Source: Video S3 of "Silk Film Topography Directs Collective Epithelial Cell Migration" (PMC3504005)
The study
The authors grow sheets of human corneal-limbal epithelial (HCLE) cells, an immortalised line, on flat or micro-patterned silk films and on glass, and test how surface topography affects the movement of the sheet and of the cells in it. The patterned films carry parallel line ridges designed to be 2 µm wide, with 4 µm pitch and 1.5 µm depth. A small drop of dense cell suspension is seeded to make each sheet.

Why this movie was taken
It is the patterned-film example captioned as migration parallel to the ridge edge axis; companion movies show a flat film and the perpendicular direction. No drug or antibody treatment is mentioned for it. Phase contrast, no fluorescent markers, single panel, filming begun 1 day after seeding, one frame every 10 min for 10 h; clock printed top left, scale bar 200 µm. The fine ridges are close to the pixel size, so their apparent direction may be unreliable; the paper does not explain the long white diagonal line.

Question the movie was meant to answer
How do the sheet border and the cells near it behave over 10 h on the ridged film?

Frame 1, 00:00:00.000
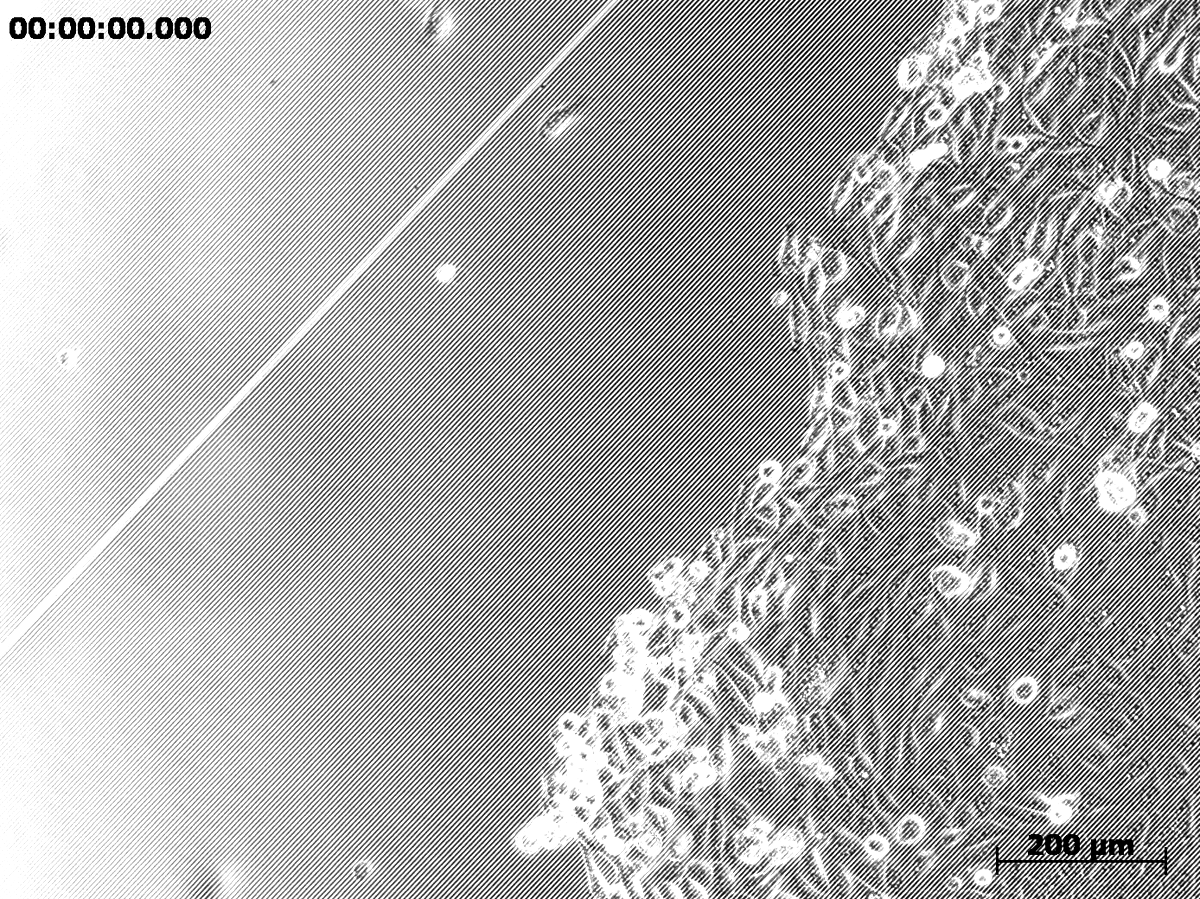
This is a sheet of corneal-limbal epithelial cells with a free border facing bare ridged silk. In such sheets, integrin adhesions grip the substrate, actin-driven protrusions pull border cells outward, and cadherin junctions pass that pull to the cells behind, so the sheet advances as a group, as the corneal epithelium does when it covers a wound. Ridges this size can bias adhesions and actin bundles along their length (contact guidance, known from other work). The experiment asks whether that bias steers the border and individual cells, or whether cell-cell cohesion overrides it.

One day after seeding, the interior is a largely continuous layer of spread, phase-dark cells. Many are spindle-shaped, and a good number lie roughly along the apparent ridge axis, but others do not, so alignment is partial at best. The border is uneven: in its lower stretch, bright, rounded cells are piled up, probably poorly spread remnants of the dense seeding drop, while the middle stretch is thinner and has elongated cells at its edge. No broad lamellipodia are resolved against the ridges. Scattered round cells within the sheet could be dividing, loosely attached or dying. Only a few isolated cells sit on the open film, so the sheet has free space ahead.

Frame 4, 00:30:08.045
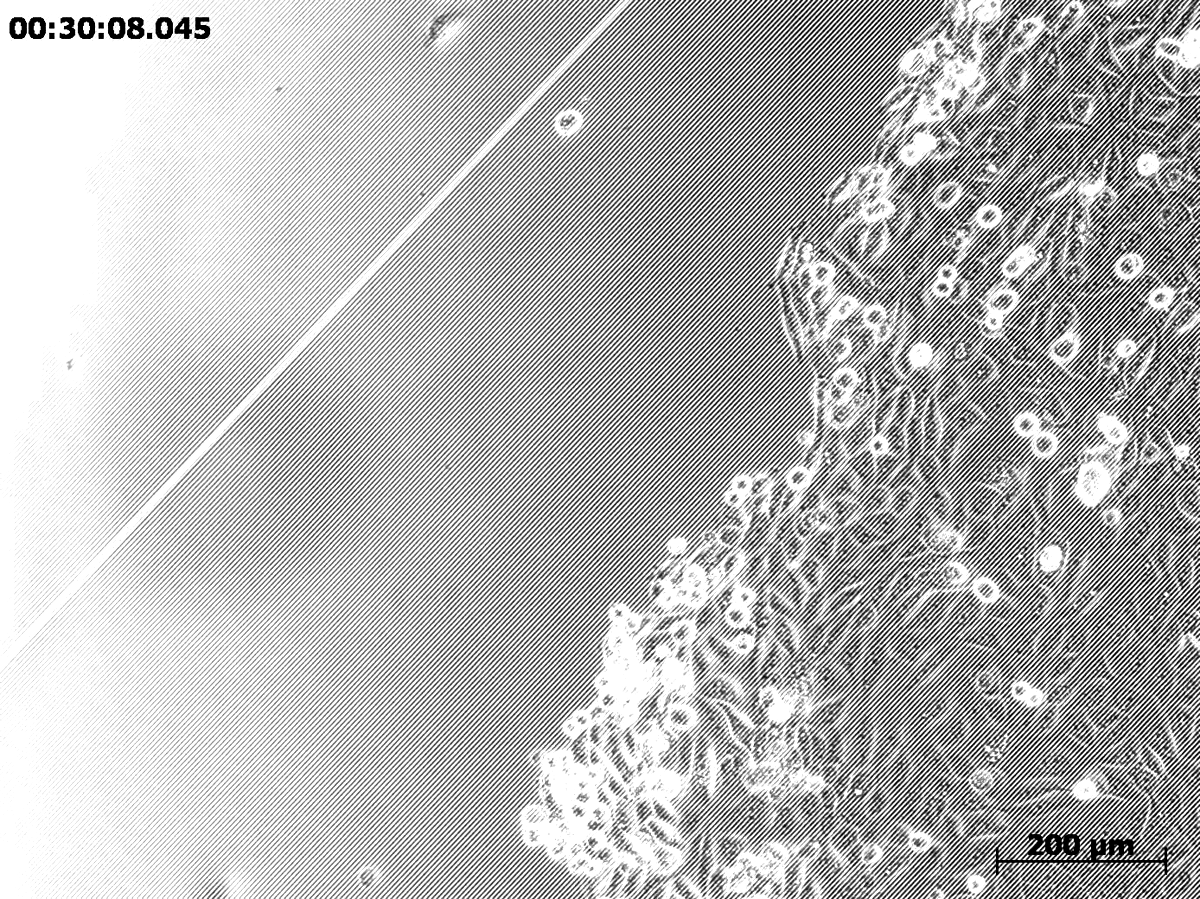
The sheet is renewing and rearranging itself more than it is spreading: its border gains only about 5–10 µm in 30 minutes, but several interior cells have gone through mitosis. Behind the middle border, one spread cell rounds up and then appears as a touching pair, and other round cells also become doublets. This supports division for at least some of the scattered round cells noted earlier. Mitotic cells round up as they weaken substrate adhesions and stiffen their cortex, and the daughters later respread.

Bright cells farther inside shift roughly 25–35 µm toward the border, and the spread layer around them moves about as far, so they are being carried by it. Interior cells are therefore crowding in behind a slow edge, where some elongated cells lie along the border rather than along the apparent ridges.

On the open film, a round cell travels about 400 µm, mostly in 20 minutes, then slows at the sheet. That is too fast for crawling, so it was probably drifting unattached. Another isolated, elongated cell rounds up, either to divide or because it is losing adhesion.

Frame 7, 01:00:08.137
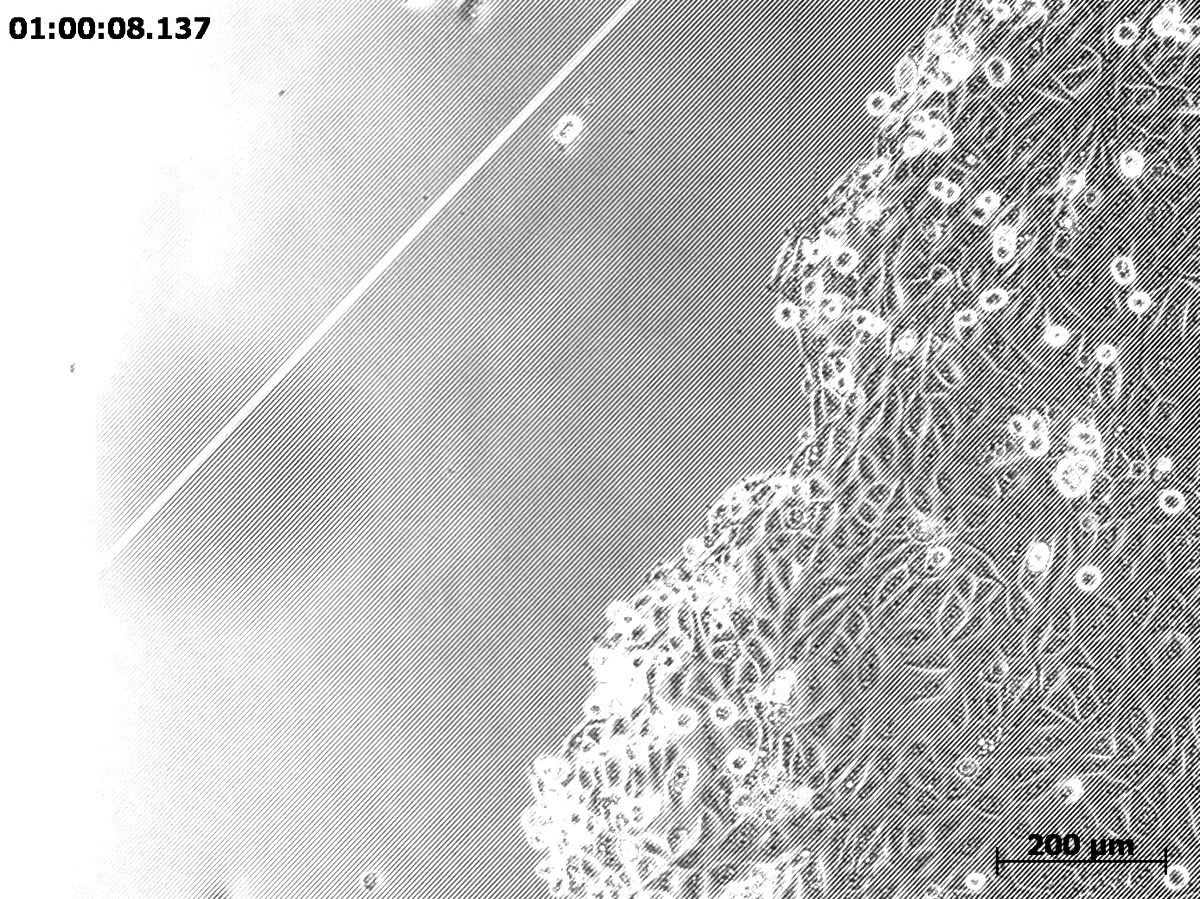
The sheet is still mainly dividing and compacting toward its margin: over this half hour the border gains at most about 10–15 µm in places, while several bright cells inside move roughly 15–25 µm toward it. That difference fits the earlier idea of crowding behind a slow edge, although loosely attached cells may not track the layer exactly.

Division turns over quickly. Two round cells behind the upper border become touching pairs, whereas two earlier doublets lose their bright outlines and flatten into the layer within 10–30 minutes. This directly supports respreading, as daughters rebuild adhesions and probably rejoin their neighbours' junctions. A cell at the middle border also rounds up, so edge cells may pause traction to divide.

On the shoulder below the notch, rounded cells give way to flatter, elongated ones lying along the edge, which there runs close to the apparent ridge axis. Contact guidance or tension along the margin could cause this. The isolated rounded cell stays attached and becomes elongated with two lobes, favouring division over detachment.

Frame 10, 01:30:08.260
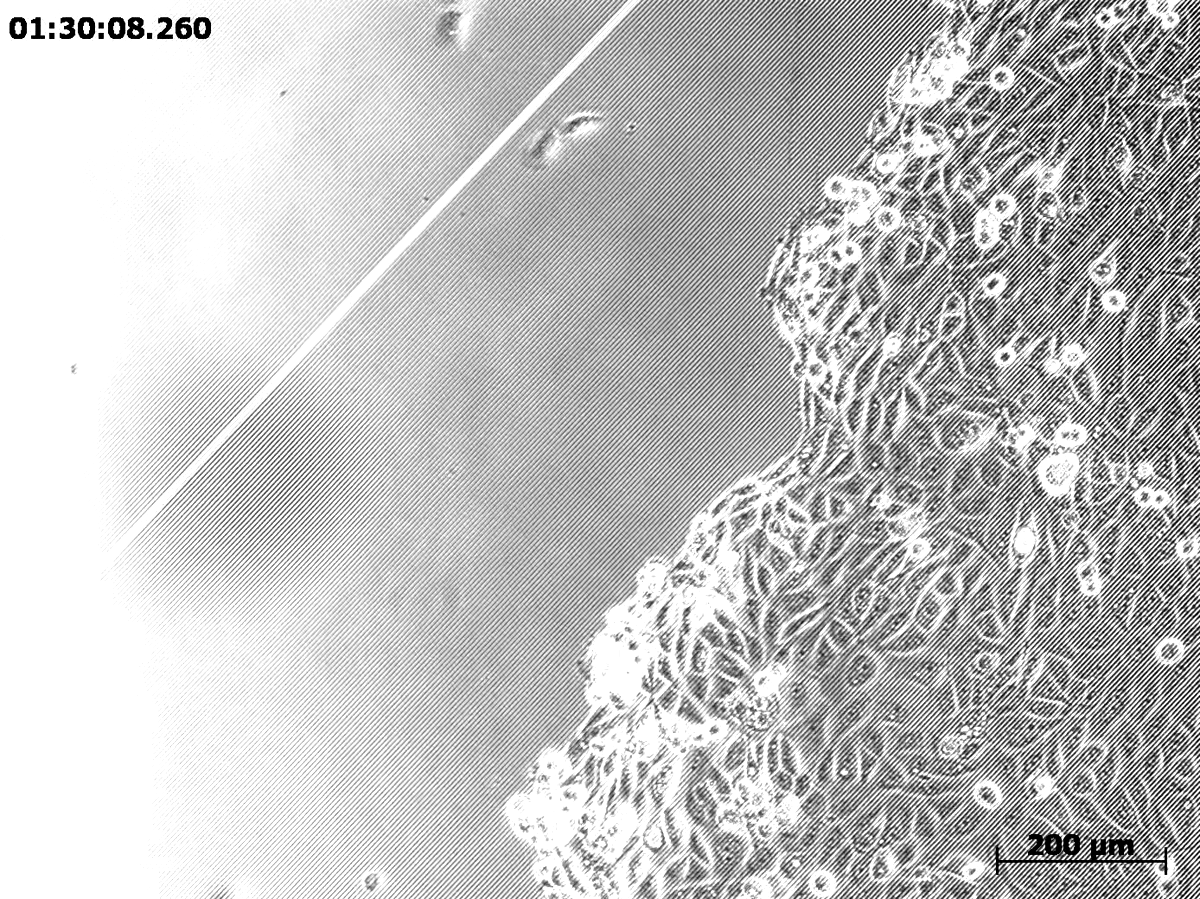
The sheet is flattening its heaped, rounded margin into spread cells, and its advance is uneven. The lowest lobe pushes out about 20 µm, while the notch and upper bulge barely move. Just behind the lower margin, round cells give way to elongated ones as adhesions and actin protrusions probably build up, so many of the "poorly spread remnants" are viable. The outermost clumps stay bright and piled. Interior clusters still shift about 20 µm toward the border, even where the edge is nearly static, consistent with continued crowding.

The isolated cell on open film has divided. Its two lobes become two flattened daughters within 20 minutes, separating roughly along the apparent ridge axis before one bends away from it. With no neighbours pulling, this could reflect contact guidance, but the division axis alone could set that direction, and one pair cannot distinguish them.

Two round cells deeper in the sheet also become doublets, so proliferation continues well behind the edge.

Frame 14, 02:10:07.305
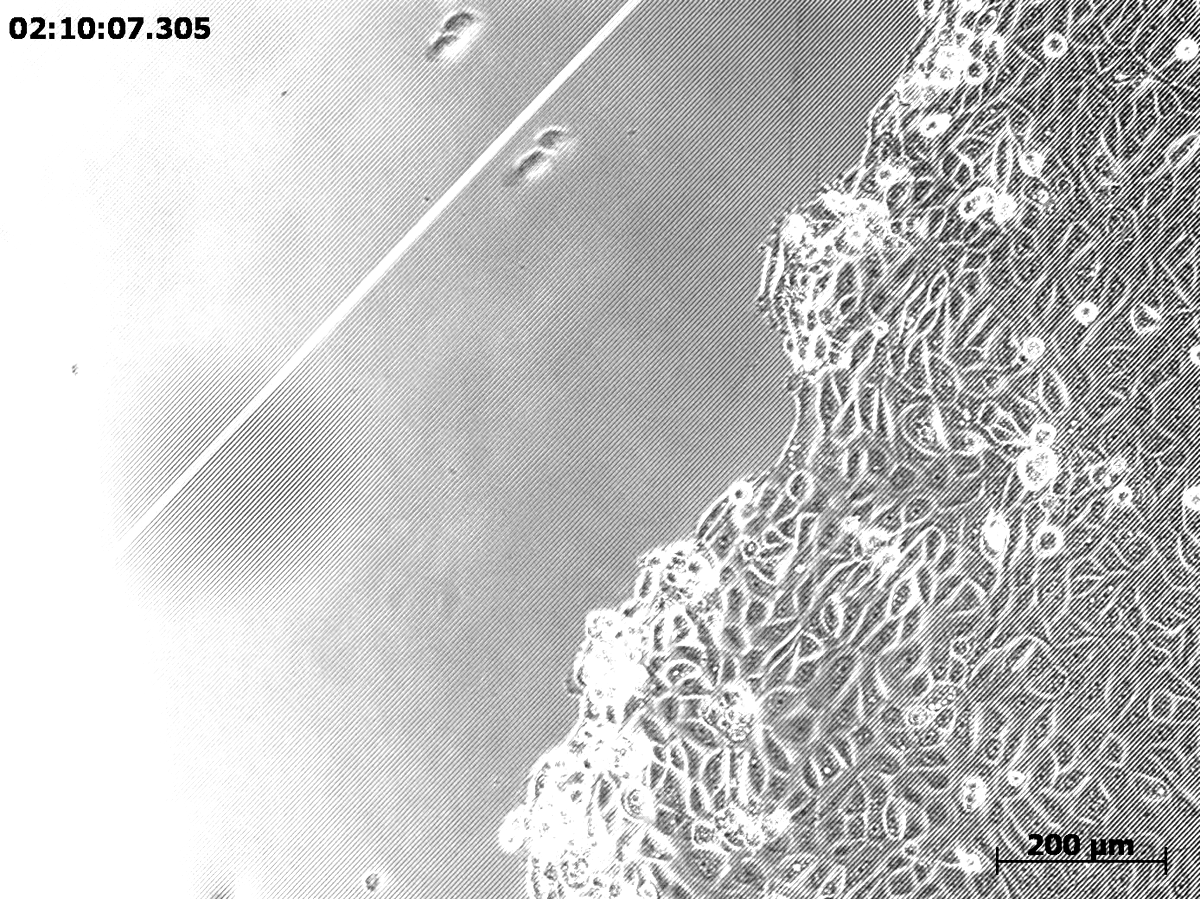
Cells are pressing into the margin faster than it advances, so the sheet is crowding and heaping at its edge. In 40 minutes the border gains only about 5–20 µm, while interior clusters move roughly 25–50 µm toward it. Round cells gather into bright heaps on the upper bulge and the shoulder below the notch, so the flattening I described earlier was local and does not describe this margin as a whole.

Behind the edge, many cells look broader and more polygonal, as expected if they are being compacted, though focus may sharpen their outlines. The notch edge becomes a smooth concave arc; in other epithelia such arcs often carry contractile actin cables, but actin is not visible here.

Cell turnover continues: some round interior cells flatten, one near the lower interior becomes a doublet, and another newly rounds up. On open film, the two daughters shorten and draw together. That pair and a second two-lobed body lie roughly along the apparent ridges, compatible with guidance where sheet neighbours are absent.

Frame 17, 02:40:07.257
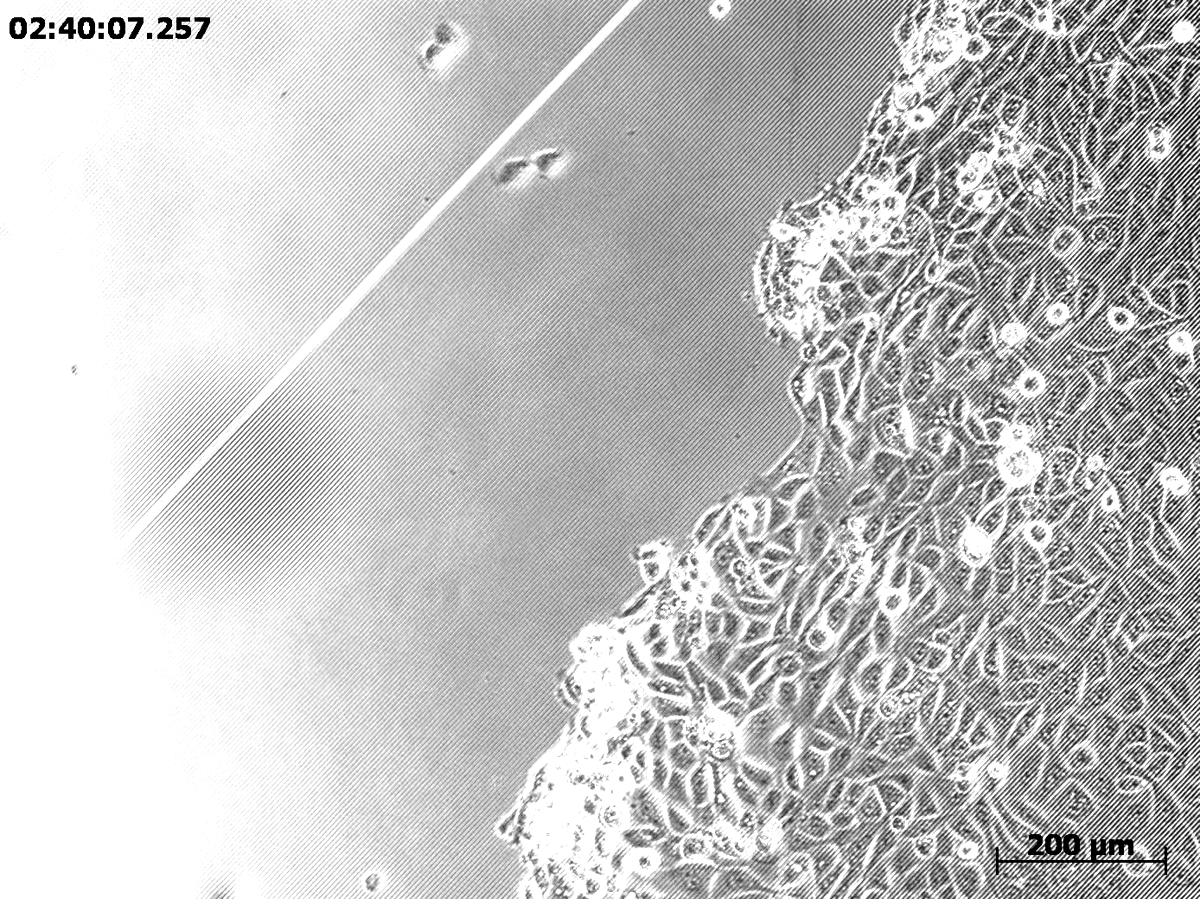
The sheet keeps feeding cells toward a margin that barely moves. Interior clusters travel about 20–40 µm in 30 minutes, while the upper bulge and lowest lobe gain only a few micrometres. In the lower half, this drift has a clear component along the apparent ridge axis, but the same direction also leads toward the border, so guidance and outward crowding cannot be separated here. At the notch, an edge cell bulges out and breaks the smooth arc, so any tension along that margin does not hold it straight.

Mitosis is fast: near the sheet's far upper interior, a spread oval cell is round within 10 minutes and a doublet by 30. At least two more spread cells behind the notch round up, probably to divide.

On open film, the two daughters separate again but turn away from the ridge axis, weakening my earlier case for guidance in isolated cells.

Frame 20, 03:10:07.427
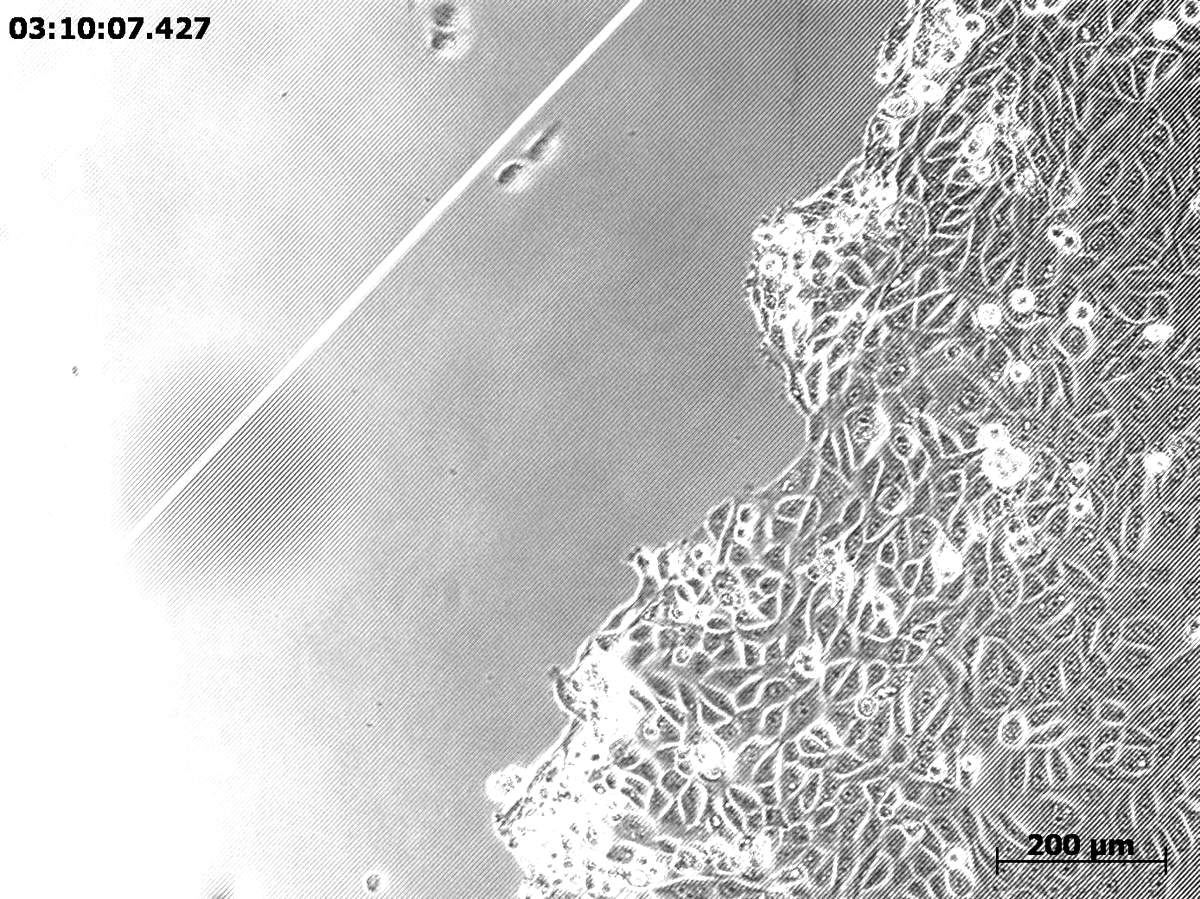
The sheet is fanning out around the notch rather than moving in one direction. Bright cells behind the upper bulge travel about 35–45 µm outward, mostly across the apparent ridges, so outward crowding outweighs any pull along the ridges there. Behind the lower shoulder, a bright cell moves a similar distance toward the lower lobe, and the spread layer around it streams about 25–30 µm the same way, along the ridges and nearly parallel to the border; guidance and diversion of the crowded layer cannot be separated there. A spread cell behind the notch moves only about 20 µm, and one mitotic cell hardly shifts, so bright, loosely attached cells may exaggerate the layer's speed.

The border still gains only about 5–10 µm. The bulging cell at the notch is drawn back in, possibly by tension along the margin, and the lowest lobe pushes out a bright, rounded mass.

That stationary mitotic cell divides after at least 30 minutes round, and an upper-interior doublet flattens. On open film, one pair realigns with the ridges while another turns away, so guidance of isolated cells remains inconsistent.

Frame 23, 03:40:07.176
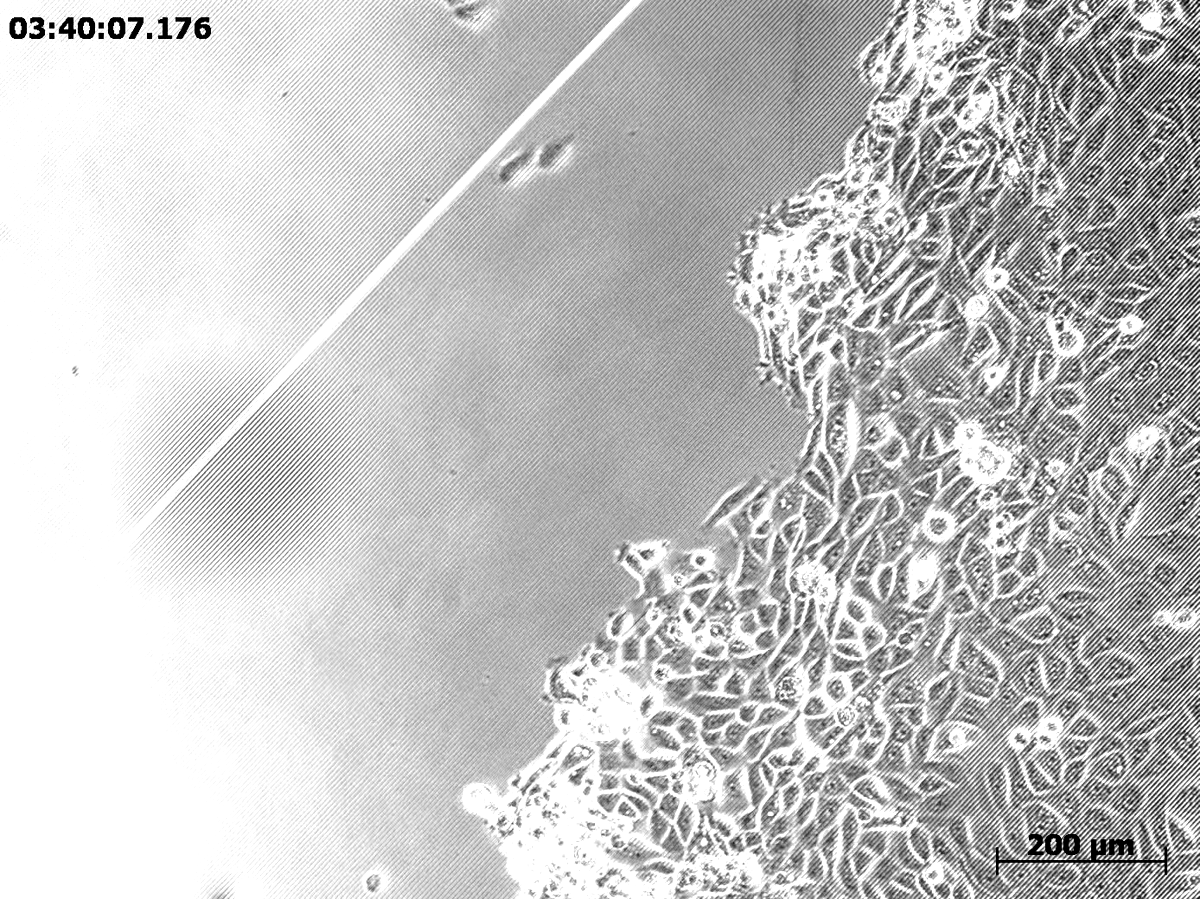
The sheet's margin is catching up with the cells arriving behind it, but only at its lobes. The tip of the upper bulge and the lowest lobe each push out roughly 20–28 µm in 30 minutes, while interior cells drift about 20–40 µm toward the edge. The shoulder between them hardly moves overall: its upper part juts out as its middle slips back. Bright cells still heap on the bulge and lowest lobe, so part of this gain is probably piled cells pushed outward rather than spreading by traction.

The notch is hardly filling. Its smooth arc breaks up as spindle cells project from its lower side and cells behind it lengthen along the margin, which suggests individual pulling or stretch between the two advancing lobes. Behind the upper bulge, many cells now lie along the apparent ridges, but stretch as the bulge advances could also align them.

Division continues: behind the shoulder, a spread cell rounds up within 20 minutes, and in the lower interior one of two adjacent round cells becomes a doublet. On open film, the remaining pair turns away from the ridge axis, so guidance there stays inconsistent.

